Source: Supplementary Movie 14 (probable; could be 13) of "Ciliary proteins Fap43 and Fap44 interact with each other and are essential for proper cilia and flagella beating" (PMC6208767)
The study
The authors study two conserved WD-repeat ciliary proteins, Fap43p and Fap44p, mainly in the ciliate Tetrahymena thermophila, by tagging them, deleting their genes and filming swimming and ciliary beating. They also examine Chlamydomonas insertional mutants (fap43, fap44, fap244) and a wild-type control strain, cc-4533.

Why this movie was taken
It is part of the Chlamydomonas comparison of flagellar behaviour. Which strain is filmed (control or a mutant) is not stated. It is unlabelled, single-panel, greyscale transmitted-light video, with no fluorescent marker. The methods describe DIC images with a 60x objective and dark-field videos of freely swimming cells with a 20x objective at about 400 frames per second; which setting and rate apply to this file is unsure. The file has 8 frames, with no printed clock or scale bar.

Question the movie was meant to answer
How do the cell and its flagella move in this strain?

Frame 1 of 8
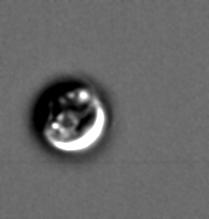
A single *Chlamydomonas* cell, a walled green alga, normally swims by beating two flagella that emerge from its anterior end. In forward swimming, the pair makes a breaststroke: each flagellum sweeps back nearly straight, then recovers with a bend travelling from base to tip, typically about 50 to 60 times per second in wild type. Dyneins anchored to the nine outer doublet microtubules use ATP to slide neighbouring doublets, and regulation of when and where they pull turns sliding into bending. From other work, FAP43 and FAP44 are needed for the tether complex that steadies the motor heads of the two-headed inner-arm dynein I1 (dynein f), which itself still assembles without them [PMC7444499]. Losing them should therefore disturb waveform or beat control more than flagellar assembly. The movie can test this through flagellar shape and cell motion, though the strain is not stated.

At the start, the cell is rounded and appears intact, with a smooth outline and refractile granules inside. The ring-like body in its interior is probably the pyrenoid in its starch sheath, or possibly the nucleus. Neither flagellum stands clear of the body, but a faint thin line slants back beside the large refractile granule and a weak edge follows the flank on its other side. These are possibly the two flagella swept back late in a power stroke, with the anterior pole between them. A single frame cannot show whether the cell is swimming.

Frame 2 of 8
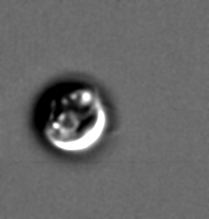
The cell body turns slightly, as expected if a flagellum is pushing on the surrounding water. The large refractile granule and its neighbours near one end shift by about one granule radius, while the ring-like body and the granule beside it barely move. Spacing between the granules is preserved, so the body pivots by 3–4° as a rigid unit rather than having its contents stirred. It also creeps about 1% of its diameter toward the end with the large granule. At this scale viscosity overwhelms inertia, so body motion closely follows the force of the moment; drift or a slight roll could contribute.

A faint curved band now lies just outside the flank beyond the large granule, ending in a short, thin streak. A second, fainter line runs along the flank on the other side of that granule. These are probably the two flagella, both bent back alongside the cell near the end of their power strokes, which would place the anterior pole near the granule. The small forward creep fits that phase. Their bases are not clear, so coordination and any I1 dynein defect cannot yet be judged.

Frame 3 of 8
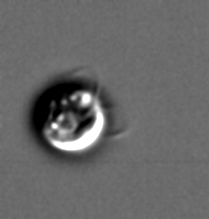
Both flagella are probably entering the recovery stroke. One lifts off its flank, reaching farther out than before and ending in a gentle outward curve. The other also stands a little clear of its own flank as a short streak. The two lie on either side of the pole by the large granule, where a short, thin process now projects, probably a flagellar base already drawn forward. This strengthens the earlier placement of the anterior pole and argues against missing flagella.

The body and its contents now shift backward, away from that pole, by about 1.5% of a cell diameter, reversing the earlier forward creep. Such backward movement is expected during recovery, when the flagella are drawn forward again, although drift or focus change could mimic it. The anterior end turns another 2° or so in the same direction as before. Similar positions on both flanks suggest roughly coordinated beating, as in a breaststroke. However, the middle segments remain unresolved and the frame interval is unknown, so waveform, frequency and I1 dynein control cannot yet be judged.

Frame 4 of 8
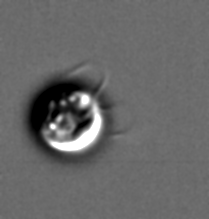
Both flagella are now in the recovery stroke. The proximal part of one has swung forward, and the short process at the anterior pole has lengthened into a gently curved shaft. Its outer part still points back along the flank, now straighter and farther from the body. The two visible pieces are probably one flagellum joined by an unresolved bend, which supports reading the process as a flagellar base. On the other side, a short segment at the pole and a streak off the flank fit the same folded shape.

Such a fold forms when doublet sliding is confined to part of the axoneme, so the bend can travel toward the tip while the distal part trails with less drag. The body slips back again by about 2% of its diameter, with its contents moving together, strengthening the case for recovery-stroke recoil over focus change. Bend formation and rough pairing are therefore present, but a subtle I1 dynein defect remains possible.

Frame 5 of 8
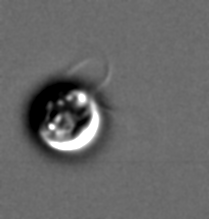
The recovery stroke advances as the bend moves outward along the better-resolved flagellum. Its forward-held proximal part is longer and now arches back toward the trailing outer part, leaving only a short unresolved gap at the fold. This strengthens the earlier reading of one folded flagellum. Probably, active doublet sliding is shifting toward the tip, so successive segments swing forward while the rest still trails.

The partner seems to be a little ahead. Its basal segment, which pointed forward and outward, has swung back by roughly 30° and lengthened, and its folded outer streak is gone. It has probably unfolded and begun its power stroke, although its outer part is unresolved and could lie outside the focal plane.

The body slips back by only about 1% of its diameter, moves about 2% sideways away from the partner, and pivots 3–4°, its anterior end turning toward the better-resolved flagellum. The two brightest granules keep their spacing, supporting rigid rotation in the image plane. A partner pushing back while the other flagellum recovers would drive its own side forward and cause this turn. Such a lead can occur in normal beating, so it is not evidence of an I1 dynein defect.

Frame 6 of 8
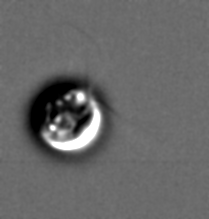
The better-resolved flagellum is finishing its recovery stroke by unfolding. The folded shape is gone. A faint thin arc instead reaches ahead and out to its own side of the anterior pole and curls back at its far end, probably the same flagellum with its bend nearly at the tip. Its traced length is about one cell diameter, plausible for a full-length flagellum. In a normal beat, this reach leads into the next power stroke.

The partner is probably already in its power stroke. Its basal part has swung farther back, and a faint, nearly straight continuation carries it well out to the side, roughly at right angles to the cell axis and about 0.8 cell diameters long. An extended shaft sweeping backward is the power-stroke shape, in contrast to the earlier fold.

The body's backward slip has stopped and turned into a forward movement of about 1% of its diameter, as expected once a flagellum pushes back. It pivots about another 4° toward the better-resolved flagellum, which fits thrust coming mainly from the partner. Bend propagation thus appears effective, and the partner appears to lead slightly, but without the strain or frame rate this cannot show whether I1 dynein control is intact.

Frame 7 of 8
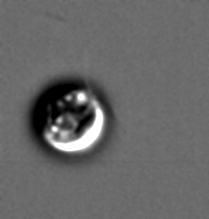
The better-resolved flagellum has probably swung into the start of its power stroke. The curled arc has gone. Its base now leans out to its own side, and a short, nearly straight streak lies slightly more than one cell diameter from the pole, almost at right angles to the cell axis. That streak is probably the outer flagellum, extended and carried sideways. The shaft between is mostly unresolved, so full extension is an inference.

The partner has swept on until its visible piece lies against its own flank, as expected late in a power stroke. Its continuing backward sweep strengthens the suggestion that it runs somewhat ahead of the other flagellum, though tilt of the beating plane could exaggerate the difference.

The body now moves forward by about 1.5% of its diameter and sideways toward the partner by about 2%. Forward thrust has therefore begun, fitting backward sweeps by both flagella. It pivots another 2° in the same direction as before, more slowly, as the second flagellum's push would start to balance the partner's. One such offset cannot diagnose an I1 dynein defect.

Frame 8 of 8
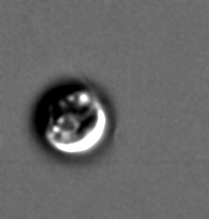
The better-resolved flagellum is carrying through its power stroke. Its basal part at the anterior pole has swung about 40° farther back and now slants toward its own flank, away from the partner, and the distal streak out to the side has vanished. Its outer part is unresolved, so its full shape is an inference.

Body motion supports a power stroke. The body moves forward by a further 1% or so of its diameter and sideways toward the partner by about 2%. The two bright granules keep their spacing but rotate together by about 2°, now turning the anterior end toward the partner and reversing the earlier pivot. A backward stroke drives its own side of the body forward, which would cause that turn.

The partner's faint segment lies farther back along the opposite flank, probably ending its power stroke. Both flagella are now swept back on either side, much as in the first frame, so the partner's lead has narrowed and the pair has probably completed about one breaststroke cycle. This short sequence therefore shows bend propagation and body recoil, but cannot establish beat frequency, stable coordination or whether I1 dynein control is impaired.

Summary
*Chlamydomonas* swims with two anterior flagella. ATP-driven dyneins slide doublet microtubules, and regulation of that sliding creates travelling bends. With no clock, only frame numbers give timing. In frames 1–2 both flagella probably lay swept back along the flanks, faintly visible, and the body crept forward about 1% of its diameter. In frames 3–4 both entered recovery, folding so that the base pointed forward while the outer part trailed. In frame 5 the bend moved outward along the better-resolved flagellum, while the partner had probably already begun its power stroke. The partner was extended sideways in frame 6 and against its flank by frame 7. The better-resolved flagellum unrolled in frame 6 and swept back in frames 7–8, though its shaft was only partly resolved. The body slipped back about 5% of its diameter over frames 2–5 and moved forward about 4% over frames 5–8, as expected where viscosity dominates. It turned about 6–7° toward the partner by frame 4, then about 10° the other way by frame 7. Its granules kept their spacing, so it moved as a rigid unit. By frame 8 its orientation was within about 1° of frame 1, and it was displaced about 3% of its diameter, mostly sideways.

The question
The movie answers the question partly. The cell has two flagella, and both probably make a folded recovery and a backward sweep, together about one breaststroke cycle. The body rocks back and forth with the strokes but gains no net forward distance. The folded recovery and the extended return argue against paralysis or a gross failure of bending, but do not exclude a subtle I1 dynein defect. Beat frequency, detailed power-stroke shape and stable coordination remain unresolved, because the sequence covers one beat, the frame rate is uncertain and long parts of both flagella are often hidden. Without the strain name or a matched control, the motion cannot be assigned to wild type or to a *fap* mutant.

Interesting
1. The body and flagella almost return to their starting positions, so the movie probably spans about one beat. If the rate were 400 frames per second, seven intervals would last 17.5 ms, close to a wild-type beat period. Another cell in the same set, of unstated strain, rocks with a period of about 7.8 frames, or 51 beats per second at that rate. Confidence is moderate for one beat and low for the frequency; longer recordings with known timing would test it.

2. The cell shows no net forward advance, because the forward movement of the power stroke only about repays the backward slip of recovery. A freely swimming wild-type cell would typically gain a noticeable fraction of its length per beat. The other cell also rocks without advancing over about twelve beats, so contact with a surface may hold cells in these recordings; weak propulsion remains possible here. I am fairly sure of the small displacement, but not of its cause; tracking unconfined cells over many beats, beside the control, would help.

3. The partner appears to start its power stroke one or two frames before the other flagellum, and the body's turns fit this order. In other work on wild type, the *cis* flagellum consistently lags the *trans*, and synchrony is weakest around the change from power stroke to recovery [PMC3973360]. A lead is therefore not in itself a defect. Confidence is low to moderate, since a tilted beating plane could mimic it. Multi-plane high-speed imaging, with the eyespot used to identify *cis* and *trans*, could test this.

